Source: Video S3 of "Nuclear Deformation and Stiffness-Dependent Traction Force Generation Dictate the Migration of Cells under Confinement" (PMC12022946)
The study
The authors print hydrogel microtunnels of controlled width and wall stiffness from GelMA (gelatin methacryloyl) by patterned UV light inside a PDMS chip, and ask how confinement and wall rigidity together affect cell migration. Most experiments use MDA-MB-231 breast cancer cells.

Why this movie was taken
It repeats the migration test with normal human umbilical vein endothelial cells (HUVECs). Bright field, no fluorescent marker. Three panels side by side show tunnels with walls of 4%, 8% and 16% GelMA (left to right; measured modulus about 3.2, 8.3 and 17.8 kPa). Gelatin was added as cell-adhesive polymer in the 4% and 8% gels. Tunnels are about 8 µm wide and 100 µm long; no scale bar. The printed clock runs from 5 to 1385 min, about 5 min per frame.

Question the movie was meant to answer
How do HUVECs move into, through and out of the confining tunnels, and does the time they spend inside differ with wall stiffness?

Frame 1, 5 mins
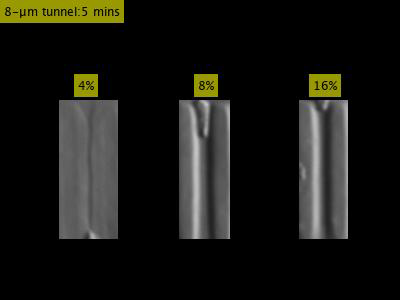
Endothelial cells, probably HUVECs, are about to squeeze through hydrogel slots narrower than their own spread bodies. In vessels these cells line the wall as a flat sheet, and during sprouting they push into tight matrix. To do so, actin polymerisation drives a protrusion forward, integrins grip the gelatin-based wall, and actomyosin contraction pulls up the rear. The nucleus, the largest and stiffest organelle, usually limits passage through gaps like these, although an 8 µm tunnel should deform it rather than block it. Wall stiffness could act in two ways: a soft wall may yield and make room for the cell, while a stiff wall resists widening but offers firmer anchorage for traction. The time each cell spends inside tests how these effects balance.

At 5 min the cells are at the entry stage. In the 8% gel, a cell has pushed a tapered front roughly a quarter of the way in, with the rest of it apparently still outside. At 16%, only a small tip reaches the mouth. At 4%, a cell edge sits at the opposite opening and the lumen looks empty, a thin line whose faint walls fit a dilute gel that refracts little light. Whether the 4% channel is narrowed by swelling cannot be judged yet.

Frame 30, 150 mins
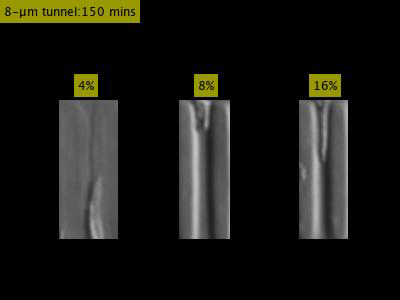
Two cells have committed to their tunnels while the third has stalled, so entry does not simply follow stiffness. In the 16% gel, the cell probes the mouth for about half an hour, then sends a slender process over 40% of the way in. Its steady advance fits actin-driven protrusion with firm traction on the wall. The 4% cell moves in at a similar pace from the opposite end, roughly 16 µm per hour if each panel spans the 100 µm tunnel.

The 4% cell's body is about twice as wide as the slit ahead of it, whose paired wall lines lie less than 4 µm apart. The cell itself is close to the nominal 8 µm, so the soft slit has probably swollen partly shut and the cell is prying it open, although low wall contrast may hide the true edges.

In the 8% gel, the cell holds its place, then draws its blunt, slightly forked front back by about 5 µm. Protrusion and contraction are probably nearly balanced there, or the nucleus is held at the mouth, but no nucleus can be resolved. With one cell per gel, individual variation could explain the difference.

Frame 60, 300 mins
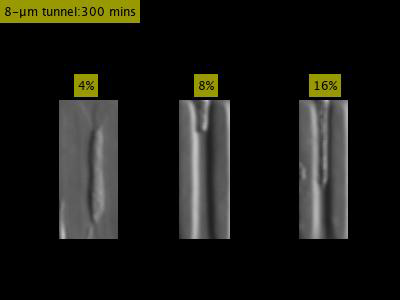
The 4% cell has now brought its whole body into the soft tunnel. Its front advances about 37 µm at much the same pace as before, somewhat faster after 250 min, when its rear also leaves the entrance and follows. Protrusion at the front and actomyosin-driven retraction at the rear are probably well coupled. The broad rear half may hold the nucleus, which cannot be resolved. A thin bright strand joins the tapered tail to the entrance. It could be a retraction fibre, another cell's edge or a wall of the slit, so whether the soft walls spring back after the cell passes cannot be read here yet.

In the 16% gel, the cell gains only about 17 µm, and most of that comes in one step. Its slender front reaches roughly 50 µm by 200 min, pulls back 5–7 µm by 230 min, then shoots forward about 10 µm between 250 and 255 min and wavers there, blunter and past the tunnel's midpoint. So sudden a gain after retraction fits a fresh protrusion or a gripped front breaking free, rather than smooth crawling. Its rear remains outside, so this is elongation rather than full entry.

The 8% cell stays stalled near the mouth, its forked front merging into one blunt edge.

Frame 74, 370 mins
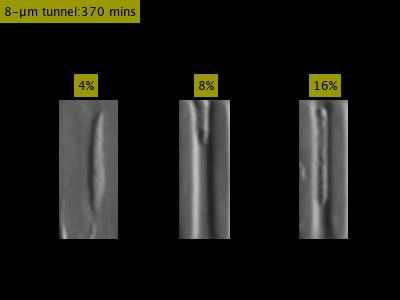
All three cells are now moving inward, and the 16% cell completes its entry. Its front advances about 14 µm, with a brief pause near 335 min. Its rounded rear clears the mouth by 345 min and follows, turning elongation into whole-cell movement. Adhesions at the entrance have probably let go under actomyosin pull. Its late full entry cannot be put down to the stiff wall, because the 8% cell, in a softer gel, is later still.

The 4% cell takes an inchworm-like step. Its front gains ground mostly before 335 min while its tail barely moves, then the tail catches up. Front and rear each move about 10 µm, slower than before. The thin curved line behind the tail could be a retraction fibre, the closing slit or another cell's edge.

The 8% cell's stall breaks after 345 min, when its blunt front narrows to a point and advances roughly 7 µm in 25 min. Renewed, more focused actin protrusion is probable. This favours a temporary balance of forces over a fixed block, although the nucleus remains unresolved.

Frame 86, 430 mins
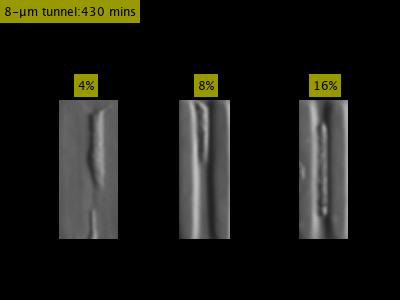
All three cells are now wholly inside, and their movement is increasingly led from the rear. In the soft 4% tunnel, the tail recoils about 10 µm by 390 min, then creeps, for roughly 16 µm in all. The front gains only 3–4 µm, so the cell shortens and its leading end broadens and flares near the exit. Rear adhesions have probably released under actomyosin tension while the front regrips or begins to spread. A tapered process now reaches into the entrance behind it, making a second cell the likelier reading of the earlier curved line, although a retraction fibre remains possible.

The 8% cell advances about 13 µm, mostly after 380 min, and its rear edge appears just inside the mouth. The earlier stall was therefore reversible; whether the nucleus caused it remains unresolved.

The 16% cell keeps its length: front and rear each move about 10 µm, the rear mainly after 390 min. A small rounded swelling at its front could be a bleb or a blunt protrusion.

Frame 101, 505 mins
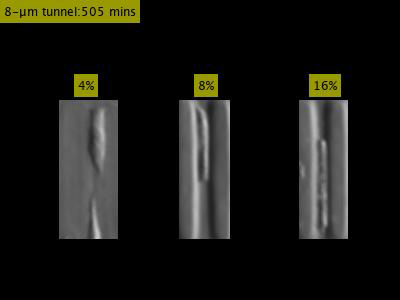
The three cells now divide the work between front and rear differently. In the 4% gel, the leading cell shortens from behind: its tail moves in about 10 µm, nearly half of it after 480 min, while its front holds and loses its flare. Rear contraction probably continues, but the front has stopped spreading at the exit, so arrival there has not yet become escape. The process behind it gains about 8 µm and thickens toward its base. This strongly favours a second cell over a retraction fibre, perhaps using the recently opened slit.

The 8% cell is led from the front, which advances about 14 µm with a brief pause near 460 min. Its tapered rear lags near the mouth, so the cell elongates, probably with protrusion outpacing release of rear adhesions.

The 16% cell keeps its length, both ends moving 10–11 µm toward the exit, which fits well-coupled traction and retraction. Its frontal swelling is lost as the tip reshapes; this does not distinguish a bleb from a blunt protrusion.

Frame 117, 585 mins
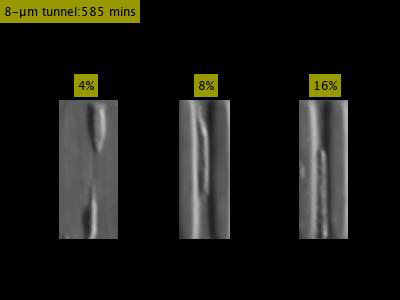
Rear retraction now drives much of the movement, while none of the leading cells has clearly escaped. In the 4% gel, the leading cell's tail snaps in about 10 µm by 520 min, then creeps about 4 µm more. This fits sudden release of rear adhesions under actomyosin tension. Its front resumes, gaining about 5 µm to reach the edge of the exit view, so the cell shortens by roughly 10 µm without obvious widening; volume may shift in depth or beyond the view. The follower's tip gains about 9 µm. A thick bulge appears 10–30 µm behind it between 555 and 565 min, without being seen to slide in from the entrance. This confirms a second cell, whose body has probably squeezed into place or swelled sideways against the soft wall. The empty slit between the cells keeps its walls less than 4 µm apart, as before the leader came, so soft walls seem to close behind one cell and must be parted again by the next.

The 8% cell's front advances about 10 µm, mostly before 545 min, while its rear thins into a tail still attached near the mouth.

The 16% cell pauses until about 545 min; its rear then pulls in roughly 7 µm, and its front follows after about 555 min to reach the exit. Contraction there probably precedes renewed protrusion.

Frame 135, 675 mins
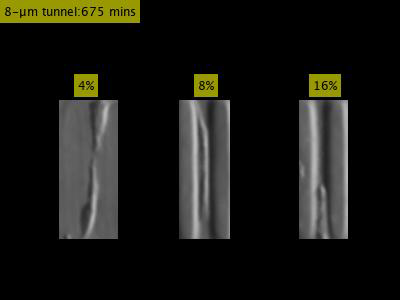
Two cells are now probably escaping. In the 16% gel, the rear creeps until about 600 min, then speeds up and retracts steadily at roughly 20 µm per hour, about 27 µm in all. This is its fastest sustained retraction so far, while its front lies beyond the exit view and the part still inside flares. Spread, well-anchored protrusion outside probably helps actomyosin contraction pull the body out.

The 4% leader changes mode: its tail makes little net progress, but after about 630 min its blunt front opens out through the exit and its body thins. Cytoplasm, perhaps with the nucleus, probably passes out while the tail stays attached. This weakens the idea of a lasting block at the exit. The follower's tip gains about 20 µm, nearly half after 660 min and much of that in one lurch between 670 and 675 min, when its body bends and the leader thins too. The tip now nearly meets the leader's tail. Signalling or adhesion between them is possible, but contact is not resolved.

The 8% cell's front advances steadily by about 17 µm, while its thin rear stays near the mouth. Protrusion is still outpacing rear release.

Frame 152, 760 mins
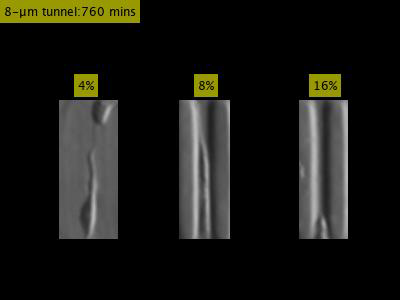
All three leading cells now pull in their rears, but in different ways. In the 4% gel, the leader's tail stays stretched and comes end to end with the follower's tip, then recoils about 16 µm in a single 5 min step between 755 and 760 min, leaving a rounded rear near the exit. This abrupt release fits failed adhesions under stored actomyosin tension. The follower's tip does not follow. It straightens as it nears the leader and kinks again from about 745 min. A link that was taut and then slackened could do this, but the kink is less than 1 µm, begins before the recoil and resembles earlier bending, so a junction is only a guess. The gap reverts almost to blank gel, as expected if soft walls close.

The 8% cell's front reaches the exit by about 730–745 min. Its tail then shifts inward faster, roughly 20 µm overall, so rear adhesions near the entrance have probably let go at last.

The 16% rear retracts steadily by about 20 µm until 740 min, then slows to a few micrometres as it nears the exit, leaving only a short forked end inside. Continuous adhesion turnover probably keeps most of this contraction smooth, whereas the 4% leader releases in bursts.

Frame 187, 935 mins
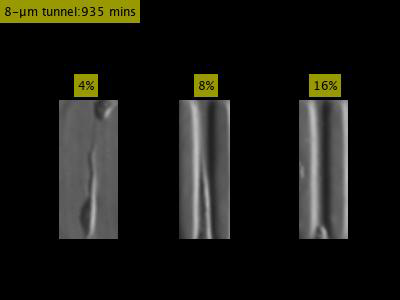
Only the 8% cell can be followed through this whole interval, because the other two panels stop being live. The 4% leader's rear draws in another 3–4 µm by 765 min, and from then on that panel repeats one image, with a rounded rear about 13 µm inside the exit and the follower's tip where the leader left it. Whether the follower later advanced is therefore not shown.

The 16% cell's rear retracts about 7 µm by 820 min, at roughly a third of its earlier pace, and ends as a small rounded knob about 8 µm inside the exit. Its panel is held from 830 min. The slowing while still live suggests that the last adhesions near the rim let go less readily, or that contraction weakens once most of the body is spread outside, but the stillness afterwards says nothing about the cell.

The 8% cell keeps leaving. Its tail retracts about 8–9 µm by 845 min, slows, then moves about 7 µm after 905 min. This stick-slip pattern fits adhesions releasing in batches under actomyosin tension, so burst release is not unique to soft gel.

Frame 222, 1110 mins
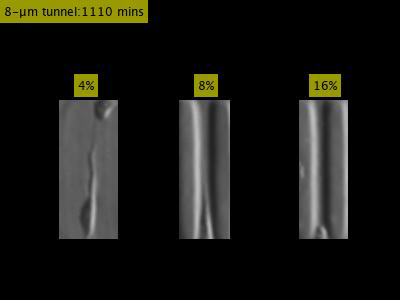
Only the 8% panel is still live, and this cell's rear now moves both ways. The tail first lengthens back toward the entrance by about 4–5 µm by 965 min, then pulls in roughly 20 µm by 995 min and another 10–13 µm more slowly by 1050 min. This supports adhesions releasing in batches under actomyosin tension. After 1080 min a thin tip extends about 6–10 µm back into the tunnel, leaving a net retraction near 20 µm. The rear has probably regained some actin protrusion, as can happen when front–rear polarity weakens once most of the body is outside, although passive stretching by a still-attached tip is possible.

The 4% leader's rear, its follower and the 16% knob remain the same held images throughout, so they carry no information about living cells here: neither rest, nor failed exit, nor a stalled follower can be read from them.

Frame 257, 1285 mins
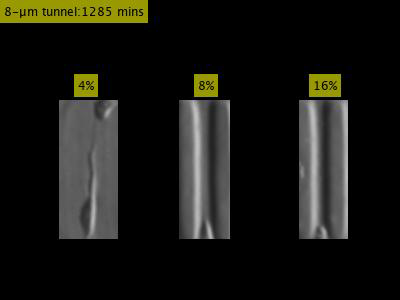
The 8% cell draws more of its remaining tail out of the tunnel, now mostly by slow creep. Its rear retracts about 5–9 µm by 1150 min, withdrawing the thin tip that had just reached back. It then creeps roughly 6–7 µm until 1255 min, and makes a last small step of about 3–4 µm between 1265 and 1275 min, leaving a short tapered end of about 13 µm inside. The tip's brief life argues against lasting reversal of front–rear polarity, but cannot separate a short actin protrusion from a strand that lost its grip. The steps are much smaller than the 20 µm recoil before, so little stored tension probably remains, with a few adhesions near the exit letting go one after another. The emptied 8% channel stays open at its earlier width, unlike the soft 4% slit, so these walls hold their shape without a cell.

The 4% and 16% panels are still held images. The 8% rear is the last to near its exit, so time inside does not rise or fall simply with stiffness here, though one leading cell per gel cannot establish a trend.

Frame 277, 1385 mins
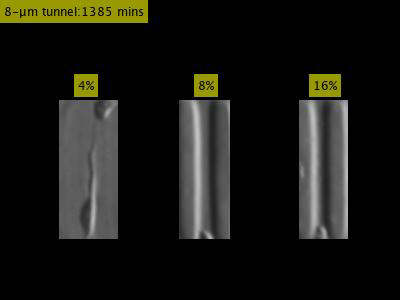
The 8% cell has nearly finished leaving its tunnel as its rear changes from a tapered tail to a short, blunt end. The rear holds until about 1310 min and wavers by only 2–3 µm until 1335 min. It then pulls in about 4–5 µm by 1350 min and creeps to the end, a net retraction near 8 µm that leaves roughly 5–6 µm inside. The last stretched adhesions have probably released under actomyosin tension, letting the cortex round the freed tail. The result resembles the last live shapes of the 4% and 16% rears, so a rounded rear near the exit may be a common late stage, not a product of stiff walls.

The 4% and 16% panels stay frozen, probably held once exit was judged complete, so their final clearance was never shown. Rears neared the exit first at 4%, then 16%, and last at 8%, where stalled entry and a clinging tail both cost time. Adhesion release thus seems at least as limiting as squeezing through, but single leaders cannot separate stiffness from individual variation.

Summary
Endothelial cells, probably HUVECs, cross these tunnels by extending the front, gripping the wall and pulling in the rear, presumably through actin protrusion, integrin adhesion and actomyosin contraction. None of these molecules is labelled. The 4% leader enters from the opposite end to the others and is wholly inside by 300 min. The 16% cell probes first, pulls back once, shoots forward about 10 µm at 250–255 min and completes entry by about 345 min. The 8% cell, already about a quarter in at 5 min, stalls until about 345 min and brings its rear inside by 430 min.

The 4% front comes within about 7 µm of its exit by 430 min but reaches it only near 585 min, as does the 16% front; the 8% front arrives at 730–745 min. The 4% rear recoils about 16 µm within 5 min to near its exit at 760 min, and the 16% rear arrives by about 820 min. The 8% cell leaves a long tail that retracts in bursts and then creeps, still about 5–6 µm inside at 1385 min. A second cell follows the 4% leader but has not crossed. The 4% panel is one held image after 765 min and the 16% panel after 830 min, so final clearance and the follower's fate are not shown.

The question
The movie answers partly: how the cells move is clear, the effect of stiffness is not. Cells enter front first, elongate, and leave when the rear releases (370, 585 and 760 min).

Counting from whole-cell entry to rear near the exit, residence is roughly 460–475 min at 4% and 16%, but more than 950 min at 8% (1385 min). Time inside therefore does not rise or fall simply with stiffness here. The long 8% stay after entry comes mainly from a clinging tail; the early stall adds to the total. In both MDA-MB-231 versions of this test the 8% panel also runs longest, which fits slowest passage at intermediate stiffness.

One leader per gel cannot separate stiffness from individual variation. Gelatin was added only at 4% and 8%, so adhesiveness also differs. Wall lines lie about 10 µm apart at 8%, 8 µm at 16% and under 4 µm in the empty 4% slit, so confinement may differ too.

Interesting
1. The 4% slit is about half as wide as the cell, parts around the leader and is just as narrow behind it (585 min), while the 8% and 16% channels stay open when empty. Cells in soft gel may have to pry open a swollen slit. Moderately sure, since wall contrast is low; confocal imaging of beads in the gel would measure it.

2. The 4% follower lurches inward at 670–675 min and comes end to end with the leader's tail, then stays behind as the leader recoils (755–760 min). The cells may have been mechanically linked, as in sprouting endothelium, but the follower's kink is tiny and starts before the recoil. Low confidence; VE-cadherin imaging, blocking antibody, or laser cutting of the leader's tail would test it.

3. Rears release in bursts at 4% and 8%, and the 8% tail outlasts its front's arrival by over 600 min. Detachment may limit transit as much as squeezing. Fairly sure of the bursts, less of the cause; paxillin and nuclear imaging, ROCK inhibition, and matched gelatin in all gels would separate adhesion, contraction and nuclear hindrance.

